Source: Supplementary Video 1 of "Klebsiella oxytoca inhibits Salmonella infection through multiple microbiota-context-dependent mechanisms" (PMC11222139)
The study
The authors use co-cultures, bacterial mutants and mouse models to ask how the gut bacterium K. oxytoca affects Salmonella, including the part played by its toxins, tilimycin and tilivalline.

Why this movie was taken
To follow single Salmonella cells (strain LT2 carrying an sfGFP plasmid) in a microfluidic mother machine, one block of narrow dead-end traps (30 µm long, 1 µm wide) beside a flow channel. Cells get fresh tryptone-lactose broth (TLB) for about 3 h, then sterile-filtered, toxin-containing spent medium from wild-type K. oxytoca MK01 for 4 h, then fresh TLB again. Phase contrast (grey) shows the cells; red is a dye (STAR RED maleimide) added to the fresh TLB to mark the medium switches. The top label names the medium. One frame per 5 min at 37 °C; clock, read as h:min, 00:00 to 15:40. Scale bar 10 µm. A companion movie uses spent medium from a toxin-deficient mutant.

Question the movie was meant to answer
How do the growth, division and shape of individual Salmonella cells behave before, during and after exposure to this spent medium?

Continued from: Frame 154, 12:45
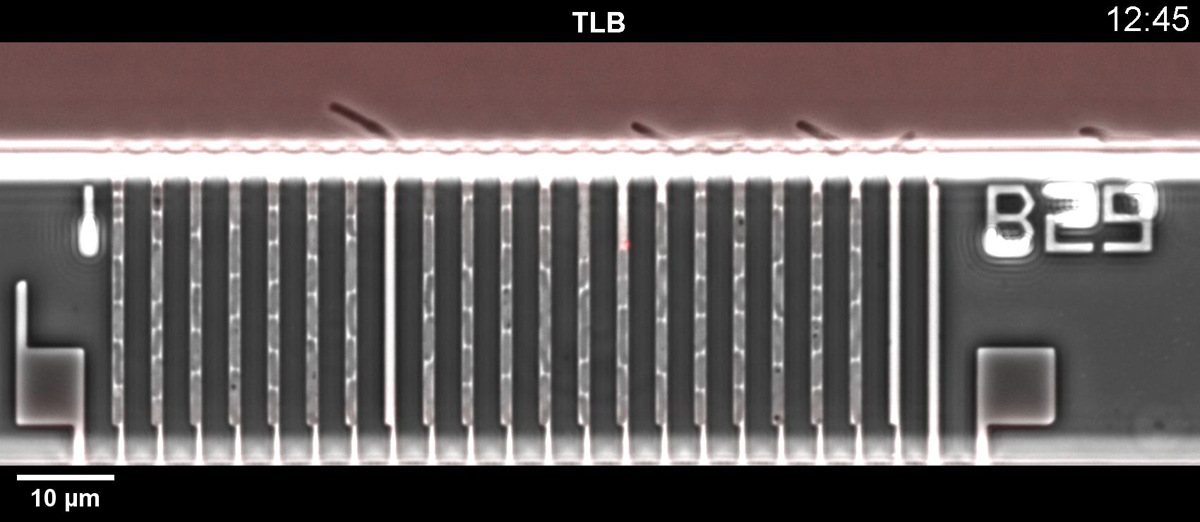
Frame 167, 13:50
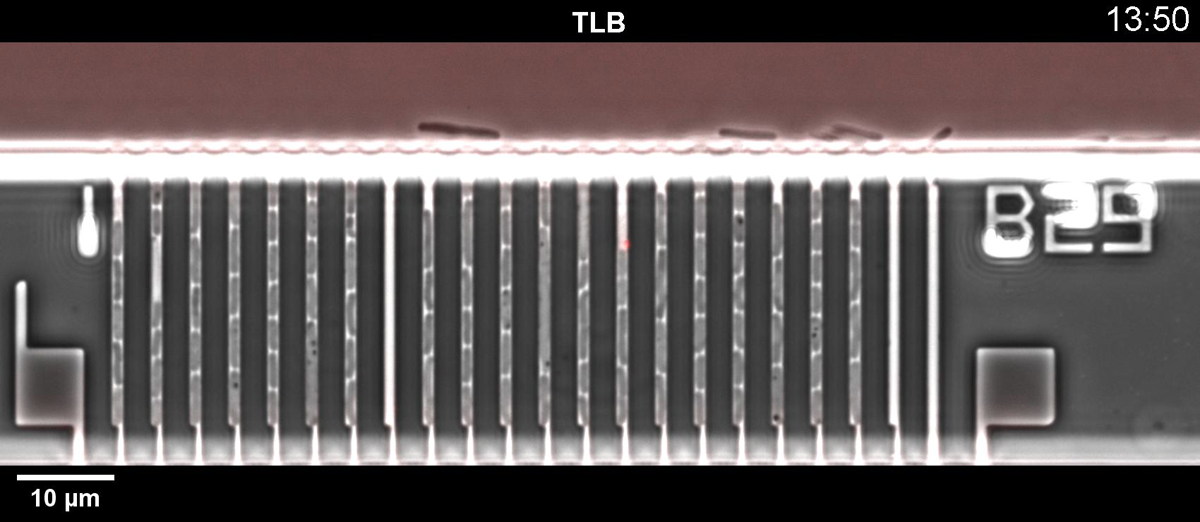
Salmonella death is spreading while the filaments keep growing. Between 13:45 and 13:50 a mid-trap cell of about 6.7 µm, which had lengthened from 4.9 µm since the return of fresh TLB, turns abruptly phase-bright along its whole length while the cells on either side stay in place. This is loss of dense cytoplasm through envelope failure, and washout is impossible because intact neighbours plug the trap. At 13:25 another file loses its outermost cell in one frame. Its contents had already broken into dark blocks separated by bright gaps, and a faint dye-tinged haze remains over about 4 µm, so lysis is likely there too.

The longest filament extends from about 11 to 15 µm and the spotted mother cell from 9 to 11 µm, both still without a junction. Most other cells do not grow measurably, and many junctions hold still to within 0.1 µm. Two files lose outer cells without residue, at 13:20 and 13:35, probably to the flow, and leave gaps of 2–3 µm unfilled at 13:50.

At the channel edge, one rod remains about 8 µm long without measurable elongation from 13:20 to 13:50, although it is bathed in fresh TLB. Slow trap exchange therefore cannot explain its poor growth. Persistent tilimycin damage, with SOS-driven filamentation in some cells and eventual death, fits, but SOS and DNA lesions are not measured here.

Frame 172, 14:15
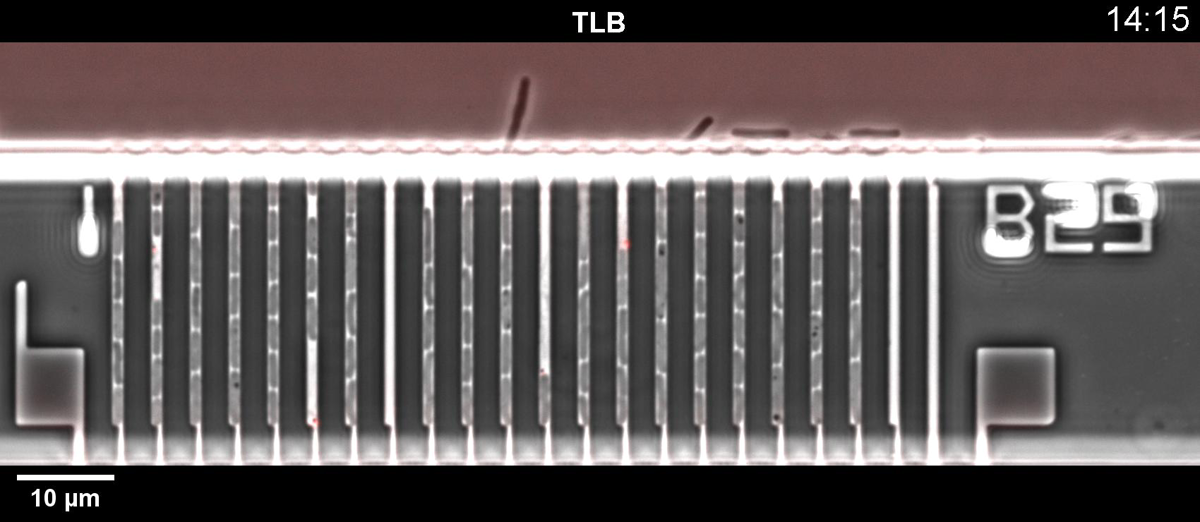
Salmonella filaments are now bursting. Between 13:55 and 14:00 the spotted mother cell of one trap, grown undivided from about 3 µm at the return of fresh TLB to 11 µm, loses its phase-dark contents in a single frame. A STAR RED maleimide focus appears in its remains at the closed end. Cells still plug the trap ahead of it, so washout is excluded; the envelope has ruptured and exposed thiols to the dye. The intact cells ahead begin to slide back into the emptied space.

Between 14:05 and 14:10 the longest filament, almost 16 µm without a junction, disappears together with the cell outside it, clearing about 19 µm of trap. Mottled residue and, by 14:15, dye at the inner edge favour lysis, although some material must have left through the mouth. A short cell behind it at the closed end survives. The cell that turned phase-bright at 13:50 brightens further and becomes dye-marked, its empty stretch keeping the same length between stationary neighbours.

Filamentation before lysis fits DNA damage with a SulA division block. LT2 carries Gifsy and Fels prophages that DNA damage can induce through the SOS response (PMC3121763), so phage lysis could explain the suddenness, but this is a guess. Most neighbours remain intact and barely move.

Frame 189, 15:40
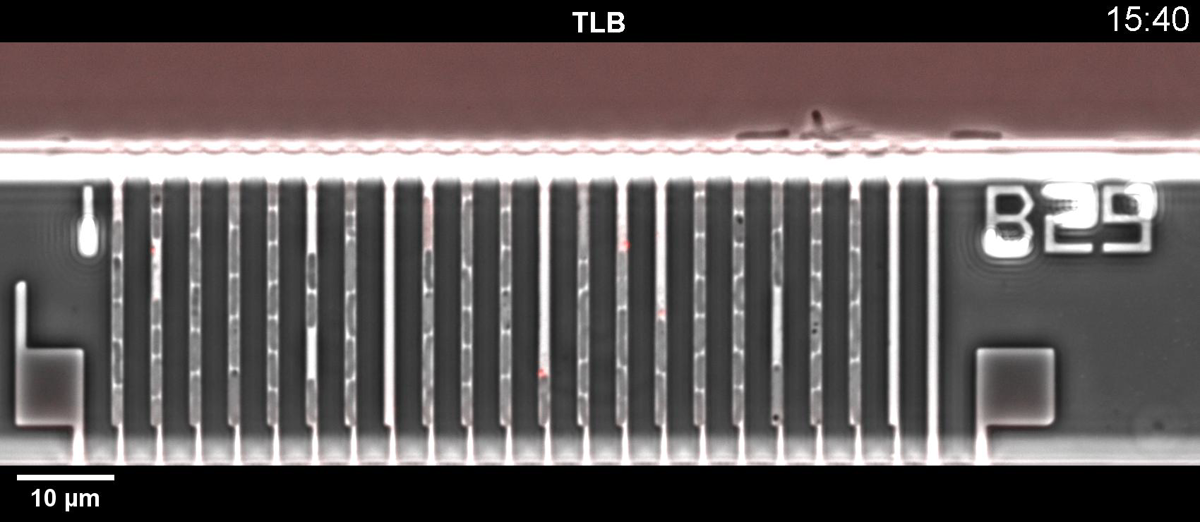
Salmonella is still dying cell by cell, with no return to balanced growth more than 8.5 hours after the spent medium was removed. Between 15:15 and 15:20 one file clears about 13 µm from its mouth inward, including a cell that had doubled undivided to about 9 µm and carried dark bodies near both ends. Dye-marked residue at the remaining edge favours lysis, with washout. At 15:40 a mid-trap cell of about 6.6 µm in another file has vanished in one frame. The two cells outside it are pushed outward by only about 1 µm and stay in the trap, so lysis, not sliding, opened the gap, and the burst probably nudged them.

STAR RED maleimide spreads through a third cell from 15:20 and strengthens to 15:40 while the cell keeps its rod shape, so permeabilisation can precede collapse. The cell at the closed end of that same trap goes on elongating undivided, to about 9 µm. In the trap that lysed at 14:00, the survivors slide several micrometres inward and the outermost cell is lost by 14:45; this is displacement, not regrowth.

Most other cells stay intact and still. In the toxin-deficient companion, 20 of 21 files grow and divide at full speed over this period and no dye-marked remains appear, so the failure and the deaths depend on the toxigenic strain's products. Tilimycin damage, possibly with prophage induction, is the likeliest cause.

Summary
Salmonella in each trap elongates, divides by FtsZ septation and pushes daughters toward the flow, so junction movement reports growth and cell length reports its balance with division. In fresh TLB (00:00–02:55), cells doubled about every 28 min, stayed about 2.5–5 µm long and refilled gaps. On meeting spent medium (03:00), elongation fell within 5 min from about 13% to 1% per frame, then to near zero. The cells crept by only about 6% in nearly four hours, as short, intact rods. Fresh TLB returned at 07:00, but growth resumed only from about 07:20, peaked near 6% per hour and then faded. A minority instead filamented: one cell reached 7.5 µm by 10:05 and another almost 16 µm by 14:05, without junctions. From 11:40, and mostly after 13:25, cells lysed singly and abruptly, in about seven of 19 files by 15:40, while most neighbours stayed intact but still. The toxin-deficient companion arrests as fast, starts adapting from about 05:00 and regains full growth by 08:00. The arrest is thus toxin-independent, probably nutritional, and the failed recovery, filaments and deaths depend on the toxins. Tilimycin DNA damage is the likely cause, but was not measured.

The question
Individual cells grow and divide regularly before exposure and arrest at normal size during it. Afterwards most grow by only about 15–20% in total over nearly six hours without clear division, some filament and some lyse. The movie answers this clearly for growth (00:00, 03:45, 06:55, 09:00) and for filamentation in a few cells (11:00, 12:45, 14:15). Lysis is clear where neighbours plug the trap (13:50, 14:00, 15:40) and probable at open ends (11:40, 13:25, 14:10, 15:20), where washout contributes. With the companion movie, the lasting effects can be assigned to the toxin-producing strain; which toxin acts, and how, is not shown. In other work tilimycin, not tilivalline, acted against gut bacteria (PMC9613472).

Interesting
Both spent media stop growth within 5 min, but only cells in toxin-free medium speed up again from about 05:00, while still inside it. Starvation probably sets the arrest, and toxin prevents adaptation, perhaps by blocking transcription of damaged DNA. I am confident of the divergence and unsure of the mechanism. Nutrient-matched media with purified tilimycin, and a transcription reporter during exposure, would test it.

Filamentation affects few cells, and several of these later burst, after lags of roughly 4.5 to 8.5 hours. SOS-induced prophages could be responsible: LT2's Gifsy and Fels prophages respond to DNA damage (PMC3121763), and colibactin, another gut genotoxin, can induce prophages in Salmonella (PMC11581169). I am confident of the sequence, but prophage involvement is a guess. An SOS reporter, phage-release assays and prophage-cured or *recA* mutants would test it; *recA* loss also impairs repair, so it cannot suffice alone.

Some cells suddenly condense, leaving bright bays for minutes to hours, and several fill out again; another takes up STAR RED maleimide while keeping its shape. Turgor and envelope integrity seem to fail in steps before collapse. The one companion file that stalls, near 11:00, shows similar bays and long cells, so they may mark stress in general rather than toxin. Confidence is moderate for permeabilisation and low for the bays and dark spots. Imaging sfGFP loss, a membrane-impermeant DNA dye and a nucleoid marker together would establish the order.

